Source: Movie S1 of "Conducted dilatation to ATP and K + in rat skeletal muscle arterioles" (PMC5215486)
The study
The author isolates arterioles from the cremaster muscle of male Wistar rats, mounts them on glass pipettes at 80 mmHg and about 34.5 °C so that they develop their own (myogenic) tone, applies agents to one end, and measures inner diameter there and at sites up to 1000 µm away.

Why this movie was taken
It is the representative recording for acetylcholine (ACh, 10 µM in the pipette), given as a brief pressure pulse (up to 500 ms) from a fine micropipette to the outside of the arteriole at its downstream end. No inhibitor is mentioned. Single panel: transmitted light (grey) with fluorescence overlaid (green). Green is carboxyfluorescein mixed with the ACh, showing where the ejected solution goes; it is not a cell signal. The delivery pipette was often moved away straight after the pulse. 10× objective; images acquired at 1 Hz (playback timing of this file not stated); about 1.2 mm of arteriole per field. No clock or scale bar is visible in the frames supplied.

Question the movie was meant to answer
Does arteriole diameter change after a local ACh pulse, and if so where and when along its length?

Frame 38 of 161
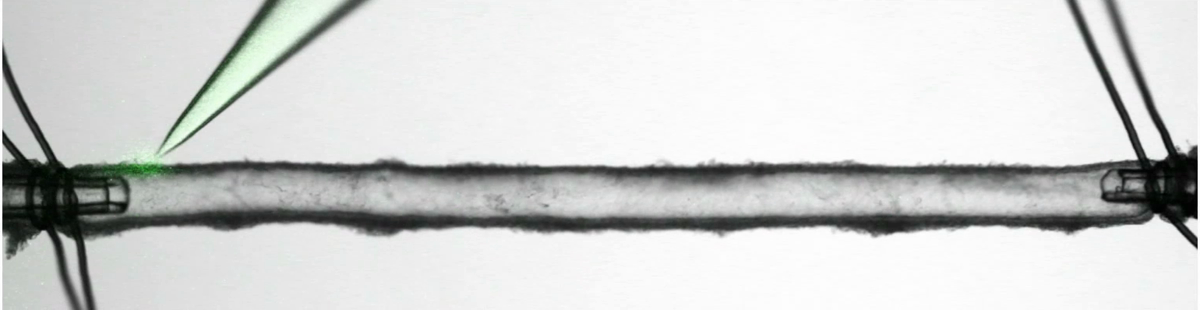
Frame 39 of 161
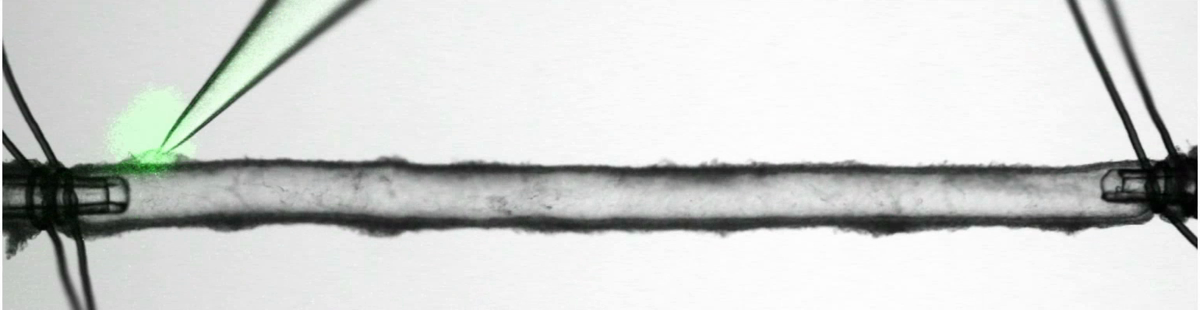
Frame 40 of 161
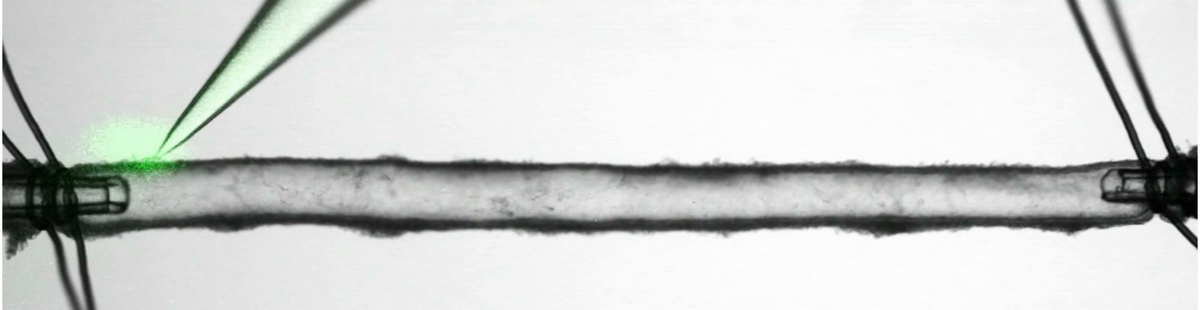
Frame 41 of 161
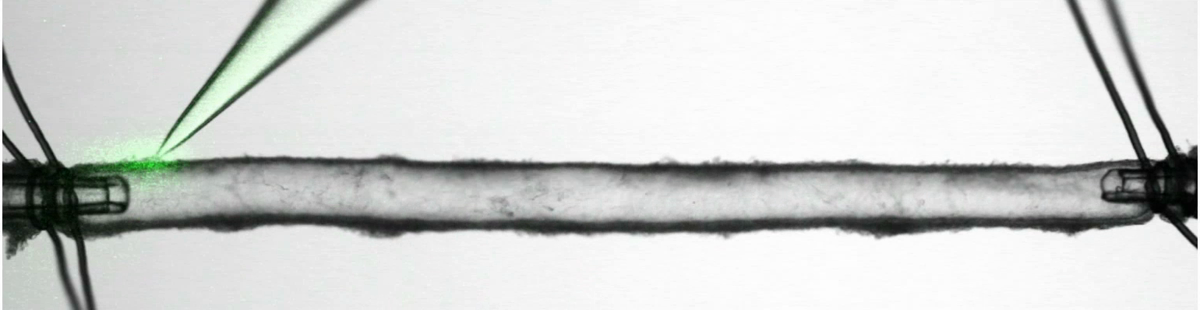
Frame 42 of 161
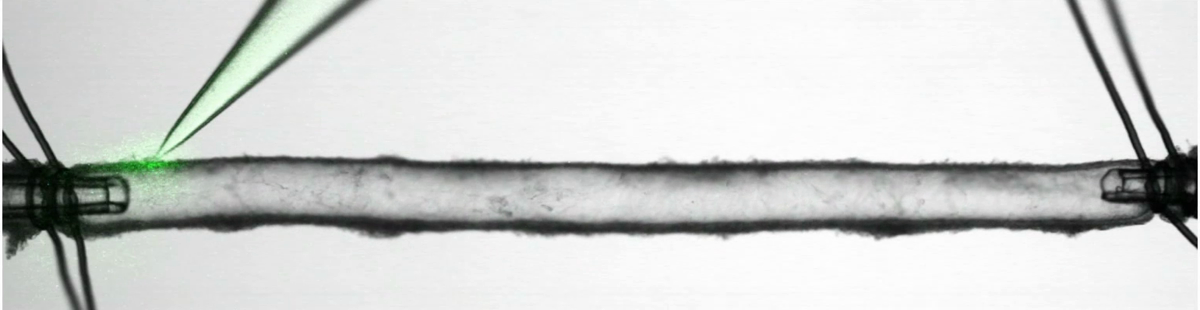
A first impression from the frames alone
Remote dilation is delayed with a slow foot and then a steep rise, rather than a simultaneous scaled-down copy. Seen: the far third gains only ~0.5-1 µm by frames 39-40, then reaches ~3 µm and ~5.5 µm at frames 41 and 42. Its steepest step (~2.5 µm per frame) is almost as large as the local one (~3 µm per frame). Half-maximum comes 2.5-3 frames later at 900 µm than at 100 µm, about 0.3 mm/s if frames are 1 s apart. Established: passive electrical spread over this distance should take well under a second. Inference: the delay may come from a voltage or calcium threshold in remote muscle, slower muscle relaxation to a weaker signal, or a slow active relay such as an endothelial calcium wave accompanying the electrical signal. The tiny early foot could be the fast electrical component, but it is close to the measurement limit and could be mechanical.

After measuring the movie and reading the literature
Distant arteriole widens two seconds late, then steeply
In one filmed rat muscle arteriole puffed at one end with acetylcholine, the far end opened about two seconds after the near end and just as steeply for its size, yet began to narrow again slightly earlier, and why is untested.

Untested first: no voltage, calcium or faster imaging exists here, so the cause cannot be settled, and the model test I could run went against my preferred cause. Everything measured on acetylcholine is one event in one vessel.

Acetylcholine puffed on one end of an arteriole makes the whole vessel widen, by a signal passed through the wall. Does the far end simply copy the near end at the same moment? Here it does not. All 17 far columns reach half-opening more than 1.5 frames after the near site, in both outer and inner diameter. A delayed copy fits about six times better than a simultaneous scaled one. Relative to its own size the far rise is as steep as the near one. Frames are probably 1 s apart: the paper states 1 Hz, and Movie S2's 478 frames match a 480 s plot.

The slow foot is less secure. It is clear at the outer edges (17 of 17 columns at frame 39) but in the lumen only 9 of 17, and the far upper wall moves inward until frame 40. Much of it is sideways shift.

Three further details matter. The near end starts to widen before the visible puff, while dye is already reaching the wall, so the stimulus was a ramp. Delay builds up mid-vessel and hardly at all in the far third, so "0.3 mm/s" is an average, not a wave speed. And the far end narrows no later than the near end: 0 of 17 columns, at four levels.

I favour, at about 35%, fast electrical spread meeting a steep threshold in remote muscle: late to cross on a rising ramp, early to drop out on a falling one. An active onset relay is close behind at about 30%, and delay models fit the onset better. The early far offset could also reflect agonist lingering at the near wall. In Movie S2, a different stimulus, 2 of 3 steps crossed the vessel within one to two frames and the first showed a 2-3 frame lag. Upstream dye and codec effects do not explain the lag.

The paper gives no delay in the passages read, but Fig 1b plots about 1 s for acetylcholine and Fig 2c longer for ATP; Fig 6b looks nearly synchronous. Two-speed and regenerative conduction are known ideas. What is left as new is the unequal timing of onset and offset in one event. A leak-free step pulse filmed at 20 Hz with voltage and calcium indicators would decide.

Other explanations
1. Slow active onset relay (endothelial calcium wave or regenerative front), about 30%. For: a delayed copy is the best onset description; onset-delay models beat threshold models, best with synchronous offset. Against: delay is uneven with distance, so 0.3 mm/s is only an average; far third opens together and falls early; 2 of 3 S2 steps are fast.

2. Mixture of a fast electrical foot and a slower component, about 15%. Against: the foot is barely present in the lumen (inner diameter 9/17 columns at frame 39) and is one-sided.

3. Local differences in muscle, about 15% (inference): mid-vessel and far segments may simply relax later. One event cannot separate this from travel.

4. Passive mechanics: likely explains much of the foot, under 2% for the steep rise, since both walls move out from frame 41 and the far fitting stays still.

5. ACh carried upstream, about 2%. Flow carries the cloud away and dye does not rise upstream; ACh below dye detection is not excluded.

6. Codec or 1 Hz sampling, about 1% for the lag; it may sharpen single front edges.

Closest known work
Nearest: PMC5215486 (source, opened). Same preparation and pulse; Fig 1b already plots a remote lag of about 1 s. Left as new: its size in this movie (2.2-2.6 frames), its unevenness along the vessel, and the onset-late but offset-early pattern, in one event.
PMC12162255 (opened, passages): mouse cremaster in vivo, ACh pulse, time courses to 2000 um; argues for regenerative conduction from weak decay. I found no onset delay in the passages returned and did not see its figures.
PMC4303742 (opened, passages): model; cites and predicts about 20 mm/s or more, with on and off fronts of different speeds. Our average onset is about 70 times slower.
PMC7935492 (opened, passages): brain capillaries, slow calcium signal converted to fast electrical signal; two-speed conduction in another vessel and agonist.
PMC6221078 (opened, passages): rat mesenteric vasomotion at 2 cm/s or more.
PMC8861442 (opened, passages): cites Uhrenholt, Domeier and Segal 2007 on calcium waves along feed-artery endothelium, which I did not read. PMC3115483 could not be opened. PMC7481125 seen in search only.

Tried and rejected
Scaled and low-passed copies of the near trace (poor). Constant-speed line for half-rise (curved residuals of +0.48 to -0.28 frame). Threshold models (poorer than delay models; against my preferred account). Foot as a clean early electrical component (inner diameter 9/17, upper wall moving inward). Codec-block check (no general excess). Upstream dye (none). Phase correlation for axial motion: neighbouring windows disagree (0.2 against 2.5 px), not used. Second dilation at frames 63-73: broad, no usable near-to-far timing.

